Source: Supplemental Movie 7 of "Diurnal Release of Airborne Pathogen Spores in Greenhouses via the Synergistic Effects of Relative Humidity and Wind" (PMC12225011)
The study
The authors examine how relative humidity and wind affect the spores of Corynespora cassiicola, the fungus that causes cucumber target leaf spot. They combine spore counts, microscopy in small humidity-controlled chambers, force measurements and wind tunnel tests, and also look at other fungi for comparison.

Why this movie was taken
It is one of the comparison films of other species. It shows Cladosporium cladosporioides, a fungus whose spores (conidia) are borne in clusters on hyphae, while the relative humidity around it is lowered. For C. cassiicola, the culture was grown on agar in a small sealed acrylic box, which was opened to add calcium chloride as a drying agent while filming under a microscope; the same set-up was probably used here, but this is not stated. Single panel, apparently transmitted light, with no fluorescent marker. A red circle is drawn on the image; its meaning is not explained. Humidity values, frame interval, playback speed and scale are not given.

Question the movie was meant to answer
What, if anything, happens to the spores, the spore clusters and the hyphae as the surrounding air becomes drier?

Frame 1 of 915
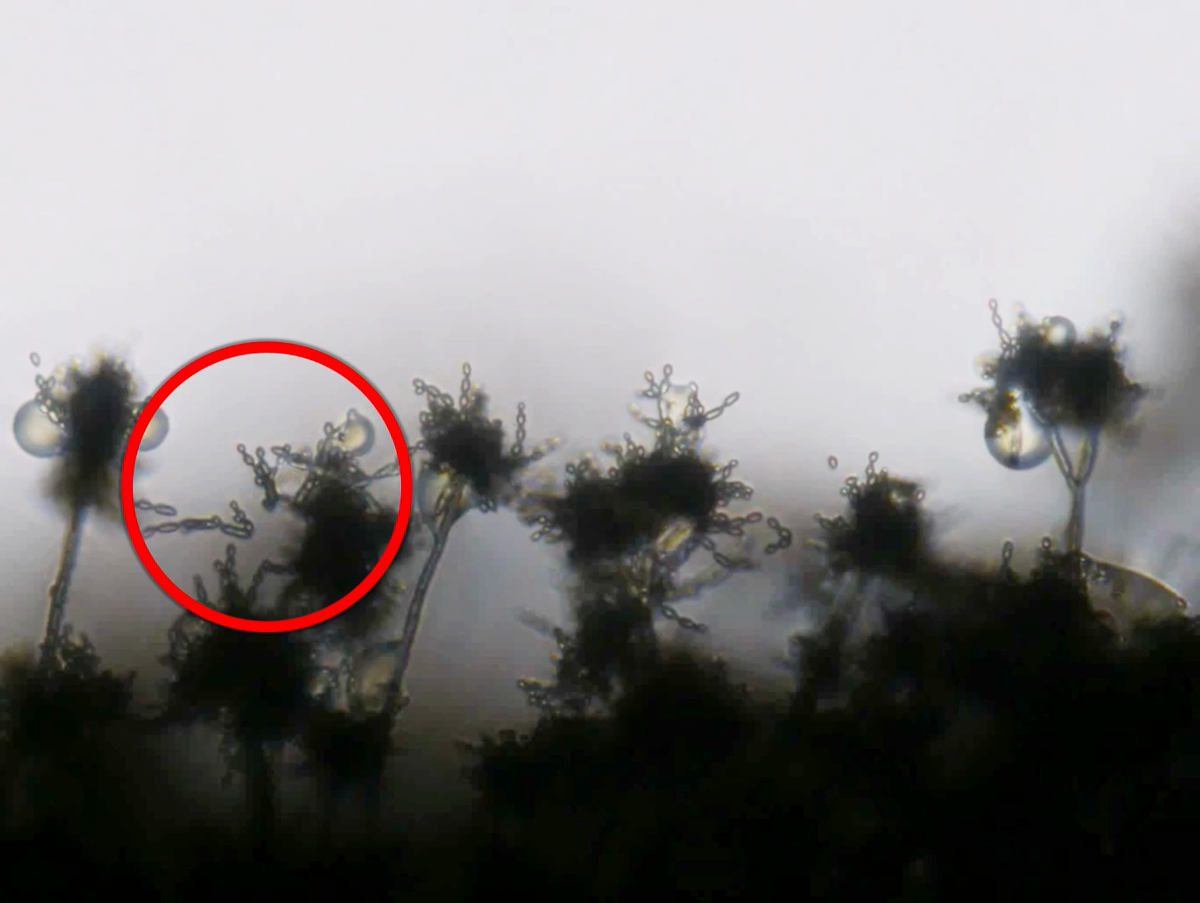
Cladosporium cladosporioides has raised upright conidiophores above a dense mat of mycelium and spores, and each carries a head of conidia into the air. In this genus the conidia bud from one another at their tips, youngest outermost, so they form branching chains joined by narrow septa that become dry scars where spores separate. Here the chains radiate from crowded, nearly opaque heads as strings of lemon-shaped cells, and some stalks fork just below the head, so the spores are held clear of the mat where moving air could reach them.

The colony starts out wet: round, refractile drops, probably water, cling to several heads and stalks. They could be condensation from nearly saturated air or fluid exuded by the hyphae; one frame cannot separate these. That they stay beaded rather than soaking the heads fits a water-repellent surface, which in other Cladosporium work is attributed to hydrophobins.

Drying will test this architecture. Evaporation should remove the drops and their capillary pull, while water loss from the walls could shrink, bend or twist hyphae and chains, straining the spore junctions. For now most chains look extended and attached, although a few conidia appear isolated, perhaps because their connections lie out of focus.

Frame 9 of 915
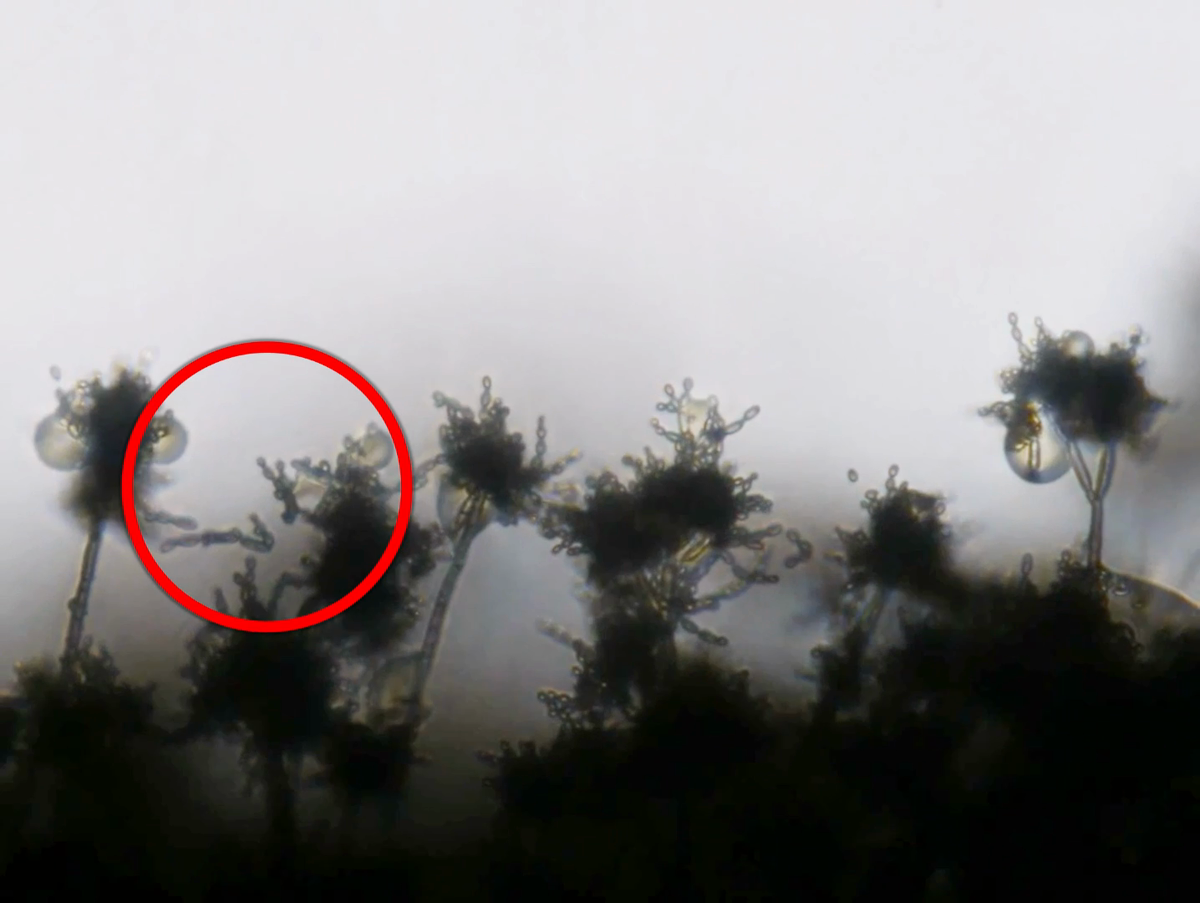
The fungus has not yet visibly responded to drying. All the conidiophores, heads and mat move together by the same amount and the focus changes, so the culture or stage was probably nudged, perhaps when the box was opened; no hypha bends or twists on its own. The spore chains keep their branching and angles relative to their heads, including the long, nearly horizontal chain between the two leftmost raised heads, and no conidium is seen to leave.

The water drops also stay in place at about the same size, so little water has evaporated and the air around the heads is probably still humid. The seemingly isolated conidia travel with their neighbouring heads, which supports the earlier suggestion that out-of-focus cells hold them. The spore junctions also withstood this small displacement while wet, although its force is unknown and probably gentle, so it says little about how firmly they hold.

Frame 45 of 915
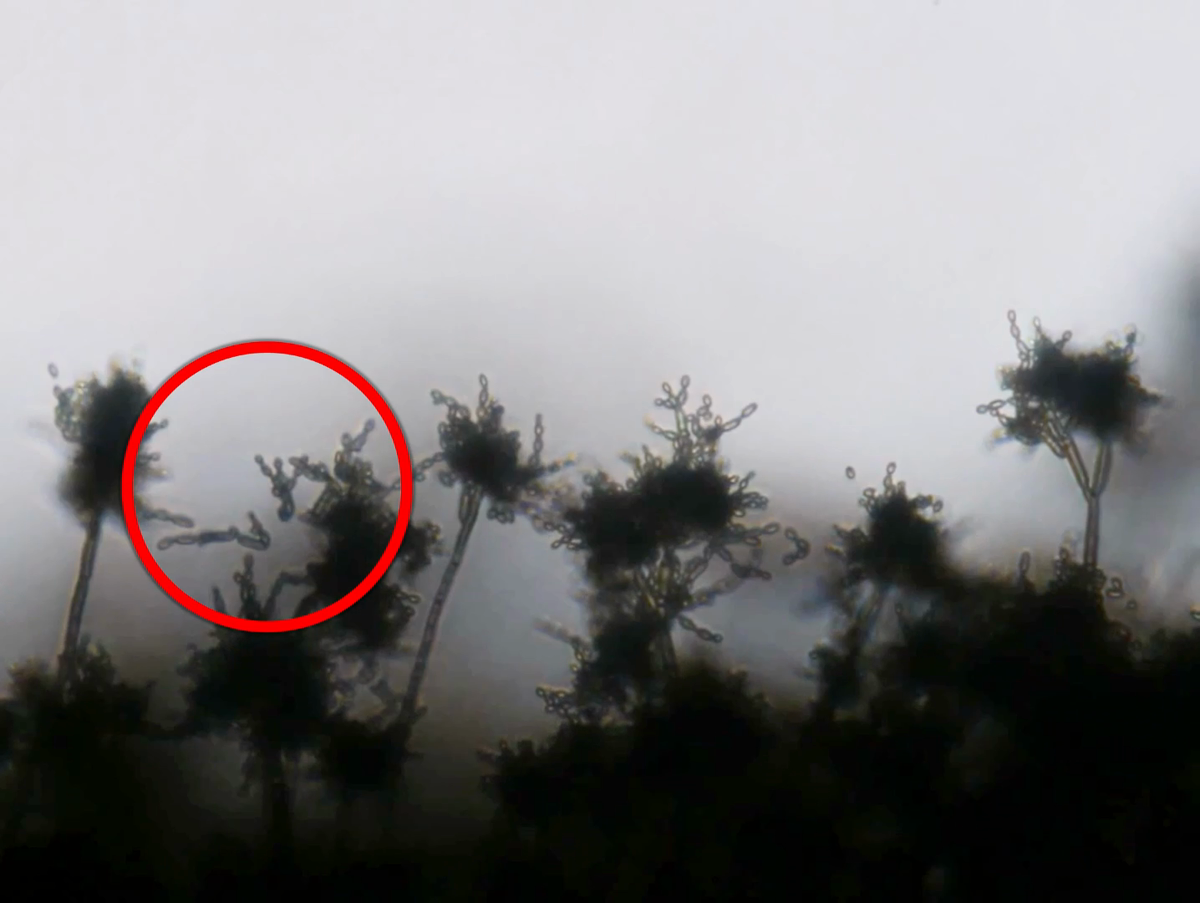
The air around the colony has now become dry enough to strip free water from the conidiophores. The small drop on top of the forked conidiophore's head disappears first. The drops on the leftmost and circled heads and the film cupped under the second tall head go at about frame 31. The large drop beneath the forked head shrinks slowly, then collapses by about frame 35, when the smooth water layer over the mat at that stalk's foot also breaks up. Diffusion-limited evaporation predicts that small drops go before large ones, because they have more surface for their volume. No obvious residue remains, so the drops were probably mostly water, though condensate and dilute exudate remain possible.

The retreating water uncovers a sporing branch under the forked head, conidia at the edge of the mat and a small conidial group under the second tall head. The forked branch's chains, bunched inside the drop, now spread outward; capillary forces may have held them together, but refraction by the drop also distorted their appearance.

The conidial chains have survived the passing water surface without visible loss, including the long one beside the leftmost head. The stalks have not visibly twisted or collapsed, so drying has removed surface water before causing any obvious deformation of the hyphae.

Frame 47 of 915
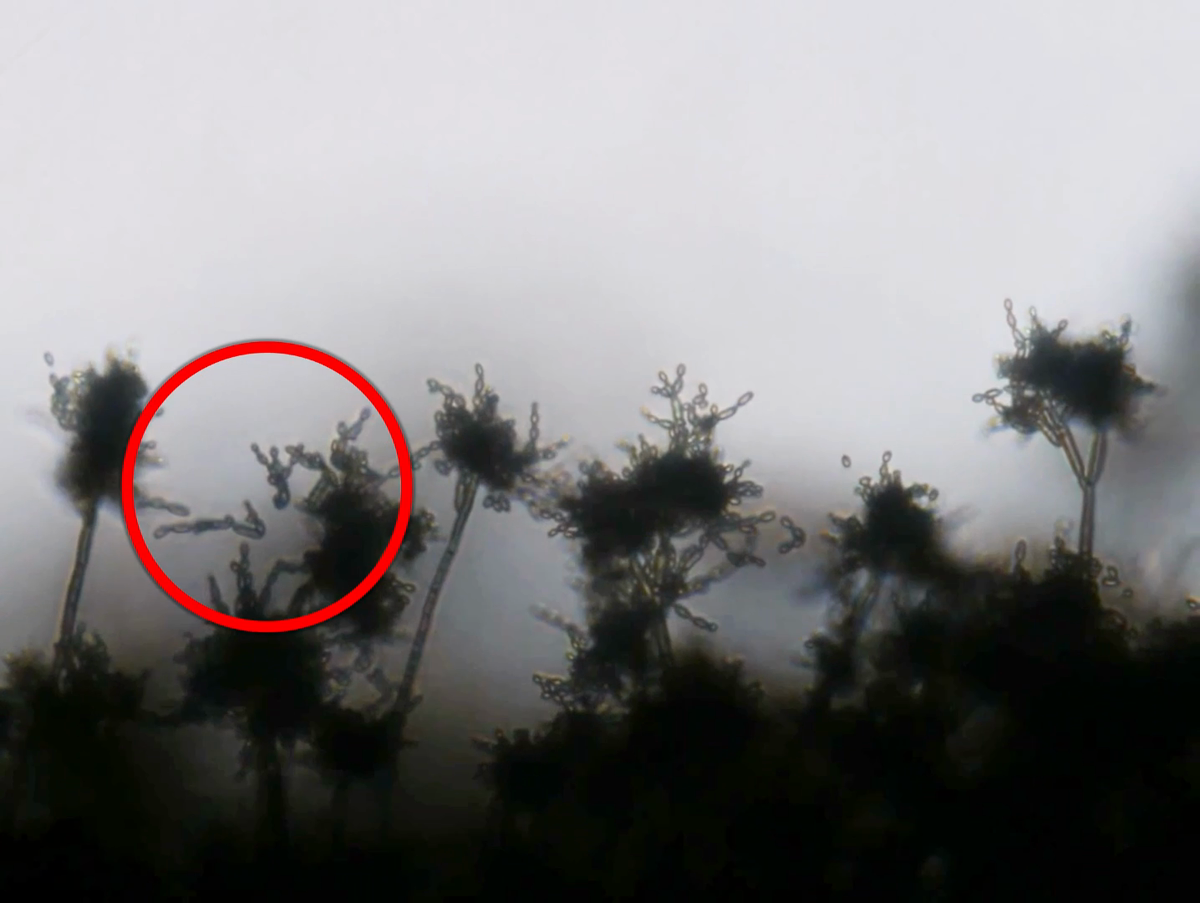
The conidiophores, now free of their large drops, show no drying response of their own over this brief interval. Heads, visible stalk bases and the edge of the mat all shift together by about the same amount. If the stalks were bending, twisting or straightening as their walls lost water, the heads should move relative to the bases, and each stalk probably by a different amount. The whole culture or the view therefore most likely moved, through a nudge or a settling of the agar, and the fork and stalk angles stay the same.

The spore junctions hold through this shift as well. The long chain beside the leftmost head, the curved group beside the central head and the seemingly lone conidium near the small head all keep their places relative to their neighbours, so hidden connections remain likely. Losing surface water has not by itself visibly released spores so far; any slower water loss from the walls cannot be judged yet.

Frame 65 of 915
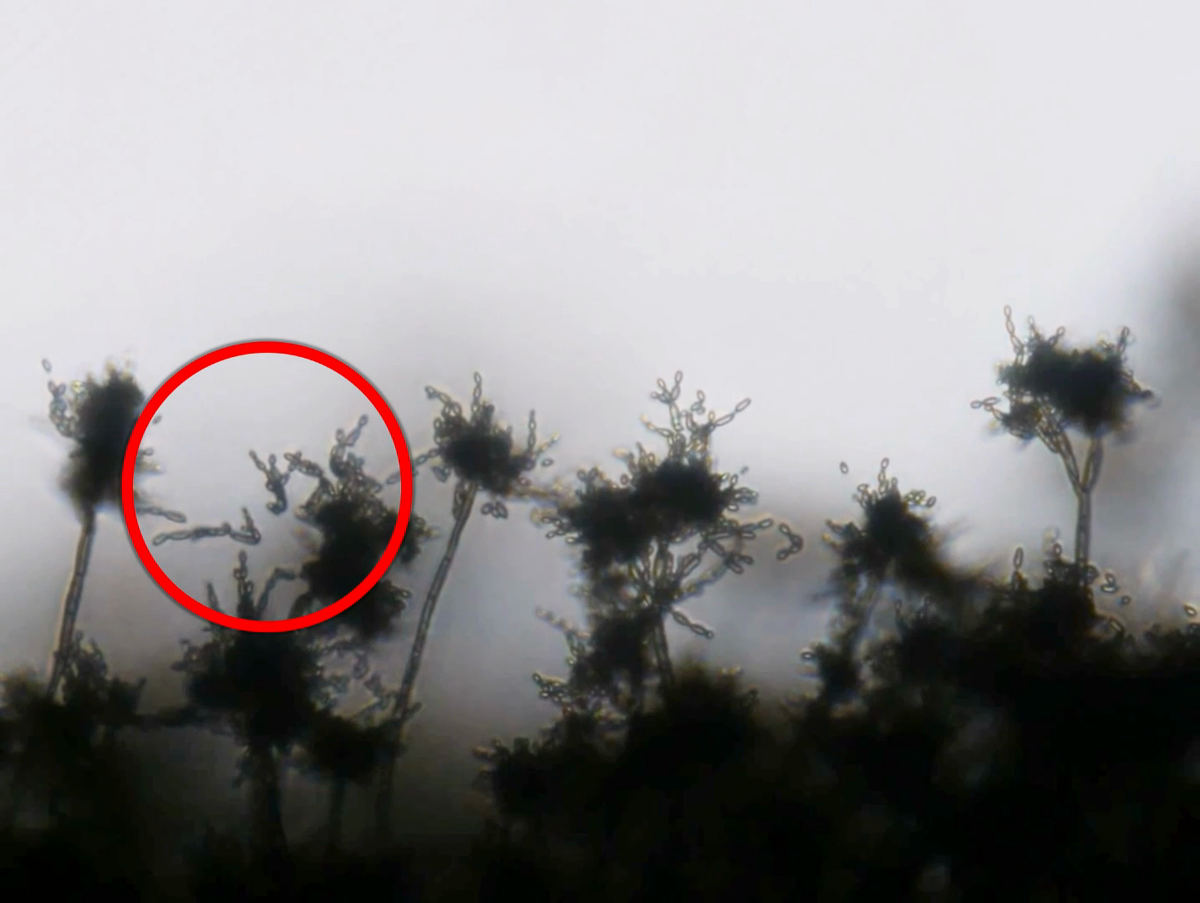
The conidiophores are still carrying their spores without a clear drying response in the stalks. Heads and mat settle in broadly the same direction by similar small distances, so this is again mainly movement of the whole culture or view. The fork keeps its angle, and the long chain beside the leftmost head, the curved group beside the central head and the lone conidium near the small head hold their places.

The small group of conidia under the second tall head stays where the withdrawing water left it, beside the upper stalk, so the spores there have not newly dropped from the head. The upper part of this stalk looks slightly more slender and less straight by the end. That could be the first water loss from its wall, but the focus sharpens over the same frames, which would narrow its outline too. No spore is seen travelling away, so surface drying still has not produced a visible release.

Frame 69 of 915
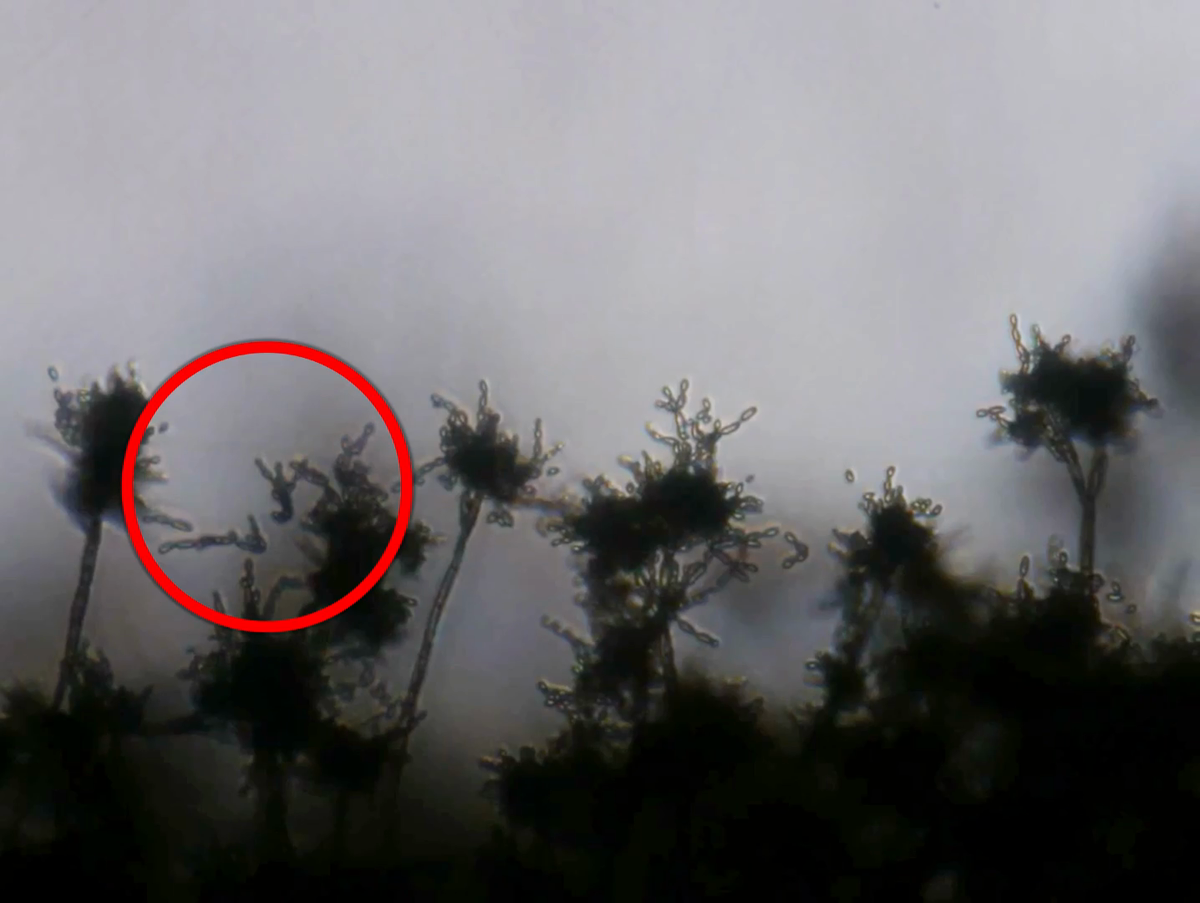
The conidiophores and spore chains still show no clear drying response of their own. Raised heads, visible stalk bases and the mat edge all shift together by nearly the same amount, and the fork keeps its angle, so the whole culture or view moved again. The conidia still hold together: the long chain beside the leftmost head and its upturned end, the curved group beside the central head and the lone conidium near the small head keep their places relative to their neighbours.

The small group beneath the second tall head also stays put, so it shows no sign of drooping or falling. Blurred chains become clearer on the outer side of the leftmost head just as the light dims abruptly, so altered illumination or focus is a likelier cause than new bending. If that dimming marks a pause in filming, the real drying time is uncertain. With free water gone, intact chains suggest that surface drying alone is not enough to release spores here, although the walls may still be losing water invisibly.

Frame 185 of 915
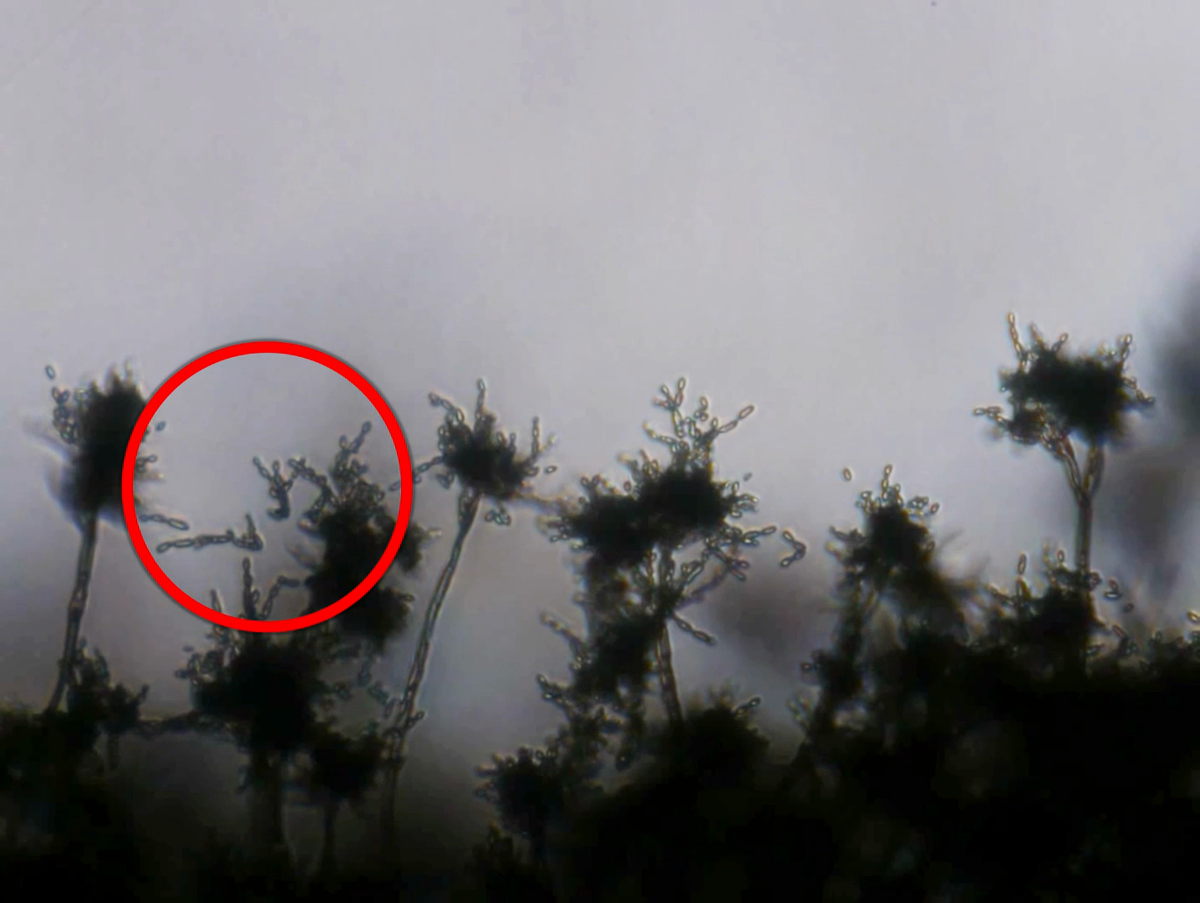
Two conidiophore stalks now deform as drying continues, the first sign that the hyphal cells themselves, and not only their surface, are losing water. On the leftmost stalk, one cell midway between head and mat changes from an even tube to a tapered, kinked form by about frame 85. The kink sharpens by about frame 105 and then holds, while the cells on either side change little. The second tall stalk thins by about a seventh just below its head, and its slight crook there becomes clearer. View and focus are nearly steady meanwhile, so refocusing is an unlikely cause. Cells losing water probably fold or flatten where the wall is weakest; a partial twist would look similar, and this single view cannot separate them.

The mat around the stalks' feet may also be starting to settle. More of the central stalk comes into view, small heads separate from the mat edge and the low head sinks slightly, as expected if mycelium or agar in other planes is shrinking or tilting.

Heads and chains move only slightly and almost together, and the fork does not open or close. The long chain beside the leftmost head, the curved group beside the central head, the cluster beneath the second tall head and the lone conidium all persist. Spore junctions therefore hold while the stalks below them begin to collapse.

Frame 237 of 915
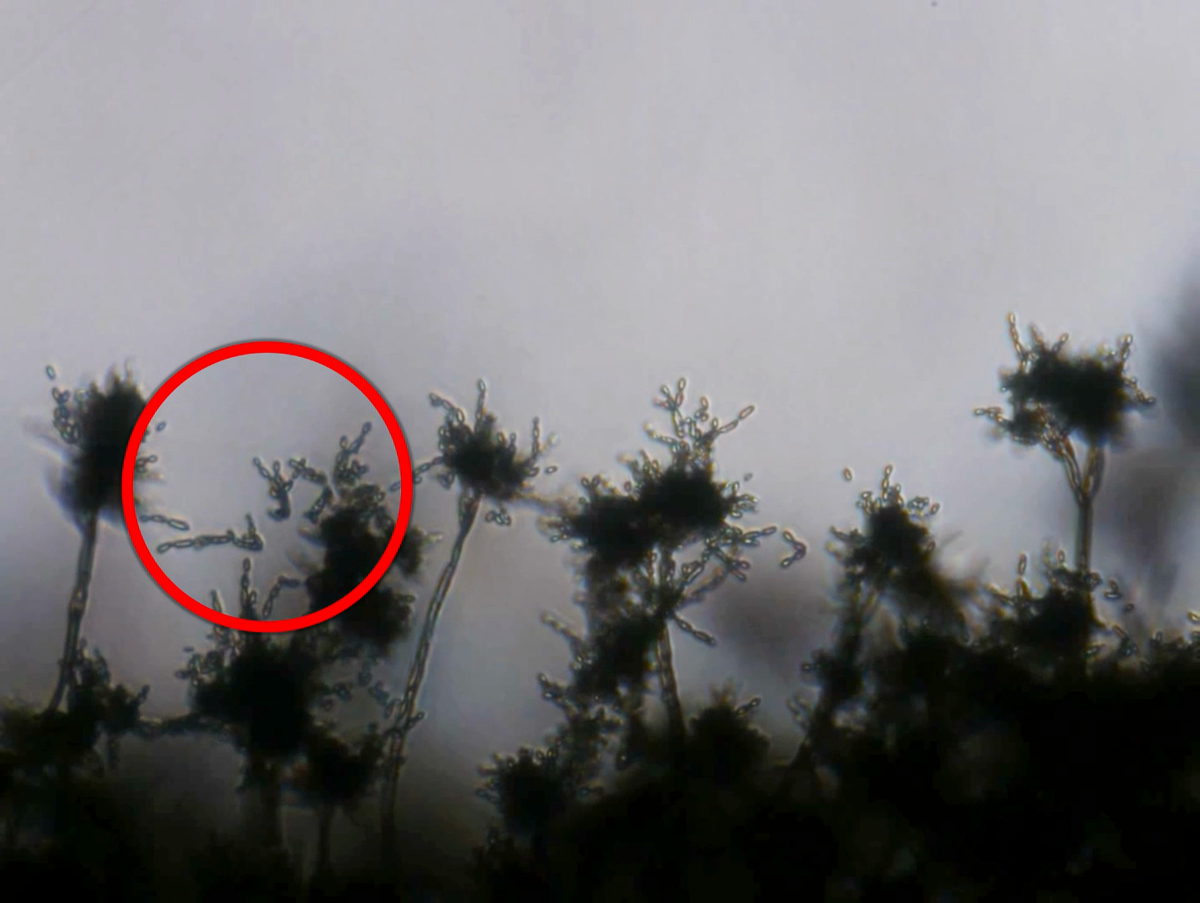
The circled head is now the first head that clearly moves by itself. Its dark mass sinks gradually and shifts slightly away from the leftmost head, opening a gap beneath the curved conidial group and exposing a blurred chain at its side. The sharp chains above it, the neighbouring heads and the forked stalk barely move or lose focus, so neither a nudge nor refocusing explains the change well, which strengthens the earlier suggestion of settling in other planes.

Water loss is probably lowering or tilting this head's support, either by shrinking the mycelium or agar beneath it or by bending its hidden stalk. The slow slide gives no sign of a sudden snap or twist. Because the chains above do not follow, at least some must be held by another head at a different depth or by something unseen, not by this mass as they seemed to be.

No conidium visibly leaves, and the long chain beside the leftmost head persists. The spore junctions in view therefore still hold while the architecture around them deforms.

